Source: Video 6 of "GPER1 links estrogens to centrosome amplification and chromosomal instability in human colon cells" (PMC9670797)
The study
The authors treat human colorectal cancer cell lines and a normal colon epithelial line with low concentrations of 17β-estradiol or of synthetic estrogen-like chemicals (bisphenol A, diethylstilbestrol), and examine centrosomes, cell division and chromosome number.

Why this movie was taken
It is one of a set of live recordings of mitosis under different treatments, with the solvent DMSO as control. It shows HCT116 colorectal cancer cells, growing asynchronously and transfected with histone H2B tagged with GFP (green, marks chromosomes). They were treated with 10 nM bisphenol A for about 40-45 h before imaging, and throughout it. Only the chromosomes are labelled; spindle and centrosomes are not visible. Single panel, widefield-type microscope, 40x objective, optical sections 2 µm apart. Images were recorded every 2 min over several hours; this clip has 21 frames, so about 40 min if none were left out (no clock is printed). Scale bar 5 µm.

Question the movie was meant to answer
How do the chromosomes of a bisphenol A-treated cell behave as it goes through mitosis?

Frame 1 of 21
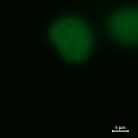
The chromatin of this HCT116 cell is still decondensed, so the cell is in interphase or at most the very start of prophase. H2B-GFP, built into nucleosomes along the DNA, fills a nucleus about 13 µm across almost evenly, with no condensed threads, and stops at a fairly definite edge, which suggests the nuclear envelope is intact. One flank is flattened or slightly indented. In other cells, centrosomes and microtubules can dent the nucleus before division, but many interphase nuclei are irregular, so I would not read much into it. A neighbouring nucleus looks equally diffuse. Blur from widefield optics could hide early condensation.

HCT116 cells are near-diploid, with about 45 chromosomes. Normally condensin compacts these, the envelope breaks down, and two centrosomes organise a bipolar spindle. Kinetochores attach sister chromatids to opposite poles, the checkpoint holds anaphase until they are attached, and separase then cuts cohesin.

The experiment asks whether nearly two days in 10 nM bisphenol A disturbs this sequence. Extra or faulty centrosomes could make transient multipolar spindles and merotelic attachments, which the checkpoint detects poorly, leaving chromosomes misaligned or lagging. With the spindle unlabelled, such causes can only be inferred from chromosome behaviour.

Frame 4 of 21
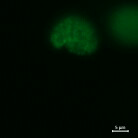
The cell has probably entered prophase: over about 6 min its chromatin has changed from nearly uniform to a coarse mesh of H2B-GFP-rich strands and patches separated by darker gaps. Condensin-driven compaction under rising CDK1 activity would do this, drawing DNA into denser fibres and clearing the space between them. Sharper focus on this nucleus could exaggerate the change; the neighbour stays diffuse but is too blurred to serve as a control. Individual chromosomes are not yet resolved, and the chromatin still fills one smoothly bounded territory, so the envelope is probably still largely intact.

The dent stays shallow, about 0.4 µm, for some 4 min, then roughly triples in depth within 2 min to become a small cleft with dense chromatin at its tip. It also shifts about 30° around the nuclear edge as the nucleus's long axis turns by a similar amount, so nuclear turning is part of the change. In other cells, centrosomal microtubules fold the envelope at the G2-M transition; adding that to the turning is my guess here. Neither feature indicates a bisphenol A effect: the study's DMSO example also becomes indented along one side before breakdown.

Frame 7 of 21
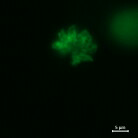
The cell has completed prophase and probably entered prometaphase within about 6 min. Its chromatin mesh first coarsened, then resolved into short, thick rods separated by dark gaps, and by now chromosome arms project outward, replacing the smooth nuclear contour with a scalloped one. The envelope therefore most likely broke down in the last 2 to 4 min, although it is unlabelled. The continued condensation supports the earlier prophase reading.

The cleft persisted and widened as the chromosomes rearranged, so it was not just a rotating fold. The arms now fan around a dimmer centre that opens toward the cleft. In other cells, early spindle microtubules draw kinetochores inward and chromokinesins push arms outward, producing such a rosette; I suspect the same here, with a centrosome perhaps near the cleft.

A wedge of chromosomes beside the cleft is partly set apart. Incomplete congression is normal this early, so this neither shows a multipolar spindle nor implicates bisphenol A.

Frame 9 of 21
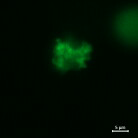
The cell is in prometaphase, and its spindle is probably gathering the chromosomes inward and reorienting them. Within 2 min the wedge beside the cleft rejoined the other chromosomes in a tighter ring with a dim centre and arms projecting outward, so its separation was brief. In the next 2 min the ring gave way to a four-lobed mass of similar area, with chromatin bridging its middle and a new deep notch opposite the old cleft. The whole set also moved about 3 µm, more than the neighbouring nucleus did.

In other cells, kinetochores on a prometaphase ring become bi-oriented as microtubules reach the ring's centre. Notches can mark where poles exclude chromosomes: two opposite notches would suit a bipolar spindle, whereas a four-armed figure can also form on a multipolar one. X-shaped arrays much like this occur in the bisphenol A and diethylstilbestrol cells that the study presents as transient multipolar arrangements, while its DMSO example passes from a ring to a band within one frame. That makes a brief multipolar stage a serious possibility. The side indentations are weaker here, though, and a tilted, uncongressed bipolar array could look the same, so without visible poles it stays unproven.

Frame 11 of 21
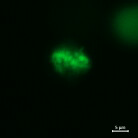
The cell is in late prometaphase, and its chromosomes are congressing into a broad, uneven plate, probably on a mainly bipolar spindle. Within 2 min, the middle and one side of the four-lobed mass merged into a band and the deep notch became shallower. On the old cleft side, a few chromosomes still trailed outward around a dim space. Over the next 2 min most of these joined the band, thinning the array from roughly 9 to 7 µm while its length stayed near 12 µm. The band also brightened, through crowding of chromatin or better focus.

In other cells, CENP-E carries pole-proximal chromosomes to the equator and bi-oriented kinetochores keep them there; the trailing group may have surrounded one pole. A single band means the forces are now mainly two-sided. It does not tell whether the spindle was briefly multipolar at frame 9, because in colorectal cancer cells multipolar prometaphase spindles usually become bipolar before anaphase [PMC2719800].

Dimmer chromatin on the old cleft side and a projecting arm show that alignment is incomplete some 10-12 min after probable envelope breakdown. The study's DMSO example had a band within about 6 min, so congression looks slower here, though two cells cannot show a treatment effect.

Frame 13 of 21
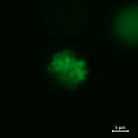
The cell is still before anaphase, and its nearly formed plate has opened out again, either because the spindle tipped out of the image plane or because some chromosomes lost or never gained alignment. In the first 2 min, the chromosomes tightened into a straighter band nearly 12 µm long and about 6 µm thick, which turned by roughly 30° and left only a faint fringe on the old cleft flank. This continued congression supports a mainly bipolar spindle.

Over the next 2 min the band became a dimmer, lobed figure of unchanged length but nearly 9 µm thick, with separate chromosome spots. A tipping disc would keep its length, widen only across the band and lose focus on one side, as seen here. In other cells, cortical dynein pulling on astral microtubules orients spindles.

The widening is lopsided, however. Chromatin lying well off the band roughly doubled on the old cleft flank, where chromosomes had trailed at frame 10. Misaligned chromosomes there, or a multipolar arrangement reopening, therefore remain real alternatives to tilt. The study's DMSO example keeps a narrow plate from its formation until anaphase. No sister sets have visibly separated, and no bisphenol A effect is established.

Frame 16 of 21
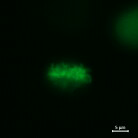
The cell is still before anaphase, with most chromosomes again in a plate that is probably now seen nearly edge-on. The array first stayed broad for about 4 min, showing a dimmer centre ringed by chromosomes and then an uneven figure with a dense band, a blurred lobe and a dark gap between them. Within the next 2 min it became a brighter bar about 13 µm long and 6 µm thick.

So quick a return, with the array's length unchanged while it was broad, suits a tipping spindle, and a plate seen along the spindle axis often looks like a ring. But the broad stage was one-sided: about a fifth of the chromatin lay more than 3 µm from the band on the old cleft flank, against about a tenth when the plate was narrow. That also fits a group of chromosomes not yet held at the equator, or a brief multipolar arrangement whose poles then clustered. H2B-GFP alone cannot separate these, and more than one may be true.

A faint fringe along the same flank and a looped arm at one end mean that the plate is still tilted or a few chromosomes remain unaligned. Sisters stay together some 20-22 min after probable envelope breakdown, an unremarkable time for the checkpoint to hold, so no bisphenol A effect is established.

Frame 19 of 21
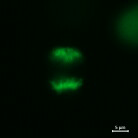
The cell has entered anaphase and is separating its chromatids into two sets. After one more frame as a tilted or unevenly aligned plate, the chromatin opened within 2 min into two dense caps joined by dimmer chromatin along the sides. In the next 2 min this connection nearly cleared, leaving two masses about 9 µm apart with only a faint haze between them. Separase has presumably cut cohesin after APC/C activation, with shortening kinetochore fibres and spindle elongation moving the sets apart. Onset some 22-26 min after probable envelope breakdown argues against a prolonged checkpoint arrest: HCT116 cells average about 23 min from rounding to anaphase [PMC2719800], though the study's DMSO example took nearer 18-20 min.

The chromatin linking the caps was probably trailing arms or peripheral chromosomes, since it did not persist as a visible bridge and the DMSO cell passes through the same ring-like stage. One set's ends bend toward the midzone, as trailing arms do; the other has a central bulge, which could be long arms, tilt or slightly late chromatids.

Two sets with nearly equal H2B-GFP signal mean functionally bipolar segregation, though extra poles may have clustered. No detached laggard is visible, but small or out-of-focus ones, and a difference of one or two chromosomes, remain possible. A bisphenol A effect is still not established.

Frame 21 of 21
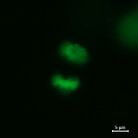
The cell is in late anaphase or entering telophase, and its spindle has nearly stopped driving the chromosome sets apart. They gain about 1 µm in the first 2 min, reaching nearly 10 µm, and no more in the next 2 min, though tilt could hide some elongation. The line joining them also turns by about 15° over the 4 min. One set broadens into a lobed disc, then a smoother, dimmer oval; the other stays about 9 µm long and becomes a blunt, bent band with one end turned toward the midzone. The first set has probably tipped toward the viewer, which makes tilt the likelier explanation for its bulge at frame 19. Early decondensation could contribute, but envelope reassembly and cytokinesis are unlabelled.

The haze left in the midzone fades, with no visible laggard or bridge, and the sets keep nearly equal H2B-GFP signal. This bisphenol A-treated cell therefore completes an apparently two-way segregation without prolonged delay. The lobed stages before anaphase remain compatible with transient multipolarity, incomplete chromosome alignment or a tilting bipolar spindle. Small missegregations cannot be excluded, and one treated cell cannot establish a bisphenol A effect.

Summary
Over about 40 min, this HCT116 cell passes from interphase-like chromatin to two separated chromosome sets. Mitosis depends on condensin compacting DNA, a spindle aligning chromosomes, and a checkpoint holding back separase until kinetochores attach; only the chromosomes are visible here. H2B-GFP shows diffuse chromatin at 0 min, a condensing mesh beside a deepening nuclear cleft by 6 min, and distinct arms by 12 min, so the envelope probably broke down at about 8-10 min. The chromosomes form a ring and then a four-lobed mass (14-16 min), gather into a broad plate by 20 min and tighten at 22 min. The array then broadens into lobed or ring-like forms (24-28 min) and returns to a bar by 30 min, through spindle tipping, incomplete alignment or both. Chromatids separate between 32 and 34 min, some 22-26 min after probable envelope breakdown. The two sets stand about 9-10 µm apart at 36-40 min, with nearly equal signal and no visible bridge or laggard. Cytokinesis is neither labelled nor shown.

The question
This bisphenol A-treated cell condenses its chromosomes, congresses them unevenly and separates them into two sets without prolonged delay. Frames 4-7 show condensation, 11, 12 and 16 show plates, and 18-21 show two-way separation. The movie answers the question partly. The X-like array at frame 9 resembles those the study presents as transient multipolar arrangements in other treated cells, and the trailing chromosomes at frame 10 and one-sided lobe at 13-15 could be misaligned chromosomes. A tilted bipolar array could produce all of these. The study's DMSO example forms its band sooner, keeps a narrow plate until anaphase and enters anaphase about 18-20 min after probable breakdown. The treated cell's prometaphase and metaphase are thus less orderly than that control's, but its total time is ordinary for HCT116 [PMC2719800]. Small laggards or unequal numbers could be missed, and two cells cannot attribute the difference to bisphenol A.

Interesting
1. The nuclear cleft deepens mainly from frame 4 and stays as an opening in the prometaphase rosette at frame 7. A centrosome and microtubules may fold the envelope there, influencing early chromosome arrangement. The cleft is clear; its cause is a guess, and the DMSO nucleus is indented too, so it is not specific to treatment. Labelled centrin, microtubules and lamin, with dynein inhibition, would test it.

2. The chromosome array narrows, broadens on one flank and narrows again within minutes (frames 11-16), and one anaphase set later broadens too. Constant length while the array is broad suits a tipping plate; the excess on the flank where chromosomes had trailed suits incomplete alignment; opening and clustering of extra poles could do both. I hold no strong preference. Three-dimensional imaging of poles and kinetochores in treated and DMSO cells would separate them.

3. The chromosomes travel about 11 µm between frames 6 and 14, after having moved only about 2 µm before, while the neighbouring nucleus shifts about 2 µm; the midpoint between the anaphase sets later lies 1-2 µm back. The DMSO example's chromosomes move only about 1 µm between rosette and the last metaphase frame. The start near envelope breakdown suggests rounding or spindle repositioning, but cell movement could contribute. The displacement is clear, its cause uncertain. Membrane and astral-microtubule labels, with cortical dynein perturbation, would test it.

